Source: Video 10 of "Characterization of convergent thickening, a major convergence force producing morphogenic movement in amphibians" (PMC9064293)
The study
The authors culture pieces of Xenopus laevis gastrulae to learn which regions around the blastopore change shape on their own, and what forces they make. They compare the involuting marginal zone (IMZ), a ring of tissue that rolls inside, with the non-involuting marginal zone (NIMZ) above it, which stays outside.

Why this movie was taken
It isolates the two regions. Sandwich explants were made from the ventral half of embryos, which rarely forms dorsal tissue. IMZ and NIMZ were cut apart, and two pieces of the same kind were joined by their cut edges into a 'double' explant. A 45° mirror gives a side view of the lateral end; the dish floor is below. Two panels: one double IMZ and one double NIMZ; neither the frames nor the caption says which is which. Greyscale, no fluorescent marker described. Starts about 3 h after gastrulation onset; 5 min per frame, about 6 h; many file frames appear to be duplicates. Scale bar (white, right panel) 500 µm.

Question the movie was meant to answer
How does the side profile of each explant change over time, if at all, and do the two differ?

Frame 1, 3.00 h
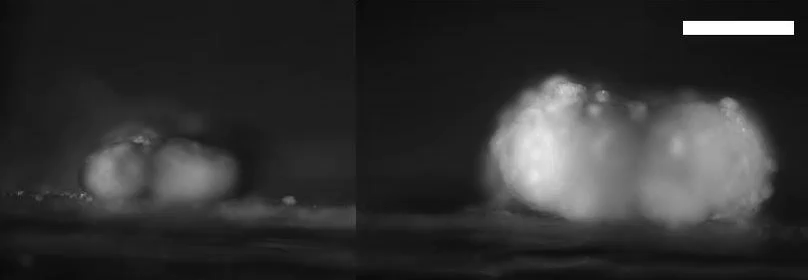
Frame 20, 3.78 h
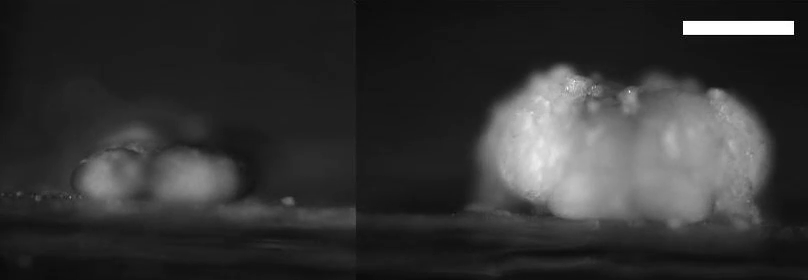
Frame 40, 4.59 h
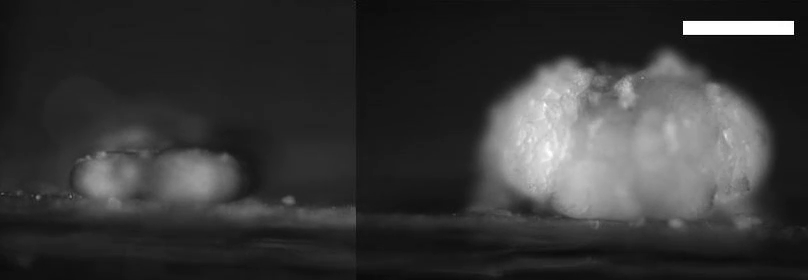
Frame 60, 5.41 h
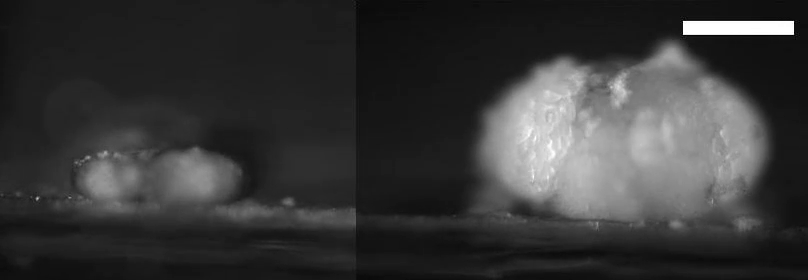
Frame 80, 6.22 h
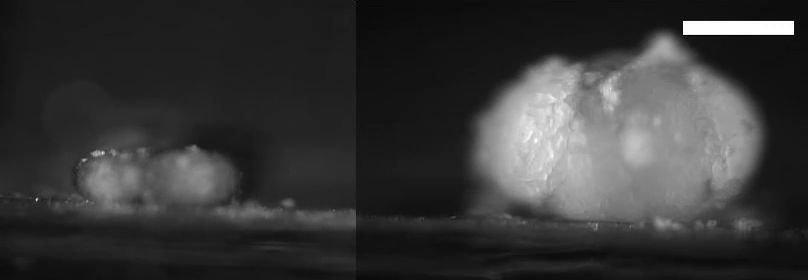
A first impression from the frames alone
Thickening and rounding separate into two phases. Seen: until about 6.2 h the profile deepens at almost constant width and its area grows. Afterwards area changes little while the outline narrows and becomes more circular. Inference: the first phase needs tissue to arrive from the hidden mediolateral axis, and that tissue goes into thickness rather than width. The second phase needs only redistribution within the cross-section. One surface-minimising process might give this sequence, because a long body first shortens along its longest axis. Two processes, active convergence followed by passive rounding, are equally possible. The background does not predict a switch.

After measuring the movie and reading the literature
Frog explant thickens first, then narrows while slipping
In the one explant filmed end-on, a joined pair of frog mesoderm strips grew taller at almost fixed width for about three hours and then narrowed while still rising, as it began to roll and slide; ordinary merging of two side-by-side lobes is enough to give this order, but the cause was not tested.

The cause is untested: there is one end-on explant, no paired top view and no perturbation. What follows is seen in that explant unless stated.

A strip of frog ventral mesoderm shortens along its length and thickens. Here two strips are joined side by side and watched end-on, so length is hidden. The first reader saw deepening at fixed width, then narrowing at fixed area.

In 1 of 1 explant most of that is real. Width stays within about 2% from 3 to 6.2 h and then drops 14%, with the same break (6.4 h) at three thresholds and before the microscope refocus. Area rises 27-31% first and 1-8% after. But the area curve bends gradually, with a break that moves from 4.6 to 6.3 h with threshold, and height keeps rising. Rounding is added to thickening; the two do not separate.

The narrowing explant is also moving. From about 6.2 h it rolls roughly 25 degrees and slides, its right margin accelerating from 11 to over 200 um/h. Rigid roll would give half the narrowing and all the late height gain, but not the 14% loss of the long axis. Turning out of the plane cannot be excluded.

Does tissue arrive first from the hidden axis? Video 9, one other explant from above, supports this: length nearly halves by 5 h and then holds, while width peaks near 5 h and falls about 10%. But its width first grew 34-41%, so 'thickness rather than width' is not general.

Are two processes needed? A simple rounding ellipsoid fits poorly. The explant, however, is built as a doublet, and its cleft fades. Surface-minimising doublets keep width within 2.4% at first and narrow later. The hidden length decides how much: starts of 1200-1350 um give 13-17% (seen 14%), 1700 um only 4%. One process can therefore give the order, if the explant was short. It was not fitted in time, has no floor or gravity, and does not explain the sharp onset. Loss of grip on the dish is my inference; narrowing may instead cause the rolling.

Video 9 width overshoots length (1.26-1.35) more than a passive doublet of its size (0.99). That leaves room for active shortening, but shorter passive doublets overshoot too (up to 1.21).

The paper plots thickness and top-view convergence and mentions rounding. What it leaves, in the parts read, is the end-on width, area and late narrowing: an unplotted detail of a known behaviour.

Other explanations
(1) One surface-minimising process on a simple ellipsoid. Against: fits leave 32-37 um rms; width falls from the start and slows, data are flat and then accelerate. Probability 0.1.
(2) Roll or viewing artefact alone. For: 25 deg roll mimics half the narrowing and all the late height gain. Against: in-plane-roll-invariant major axis falls 14%; Video 9 width also falls. Out-of-plane turning was not testable. 0.15 as whole cause, about 0.6 as contributor.
(3) Active convergence then passive rounding. For: Video 9 (1 explant) overshoots to W/L 1.26-1.35 near 5 h at three thresholds (1.21-1.27 using maximum extents), then relaxes to 1.09-1.12 by maximum extents; a passive doublet of Video 9 dimensions reached only 0.99. Against: this weakens my first report. Passive doublets with shorter starts DO pass 1 (L 1350: start about 0.96, peak 1.08; L 1200: start 1.08, peak 1.21), so overshoot is not proof of an active process; height at Video 9 start was assumed. Spreading on the dish or the excluded epithelial tuft may also add. 0.15.
(4) Refocus, threshold, duplicates. Against for width: same break at three thresholds, before the refocus. For late area change: yes, it matters. 0.05 for width.

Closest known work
Nearest: PMC9064293 (source; opened in passages): same assay, thickening, two-rate convergence along the other axis, rounding up. Left as new: flat-then-falling AV width end-on in 1 explant, with roll and slide. PMC5896886 (opened, keyword passages): convergent thickening as surface minimisation; no end-on profile kinetics in those passages. PMC7387529 (opened; abstract, introduction and start of results): fusion of human cell spheroids treated as liquid-drop coalescence, with departures from the drop model; same kind of geometry (two bodies merging), different tissue, no elongated pair. PMC10165398 (not opened; search abstract only): single cells round after partial loss of adhesion; analogy only.

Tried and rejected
My first report said no simulation passed W/L = 1; shorter doublets do, so that claim is withdrawn. First segmentation kept loose cells and floor skirt. First Video 9 mask cut into the dark centre and caught debris; replaced. First doublet simulation stalled on the grid; replaced. The 2000 um run crashed. A first Video 9 threshold check returned nothing and was rerun. NIMZ width was threshold-dependent and noisy, so the NIMZ is not a control here. Flow-derived strain was too noisy to use. Out-of-plane turning, adhesion and myosin dependence could not be tested.

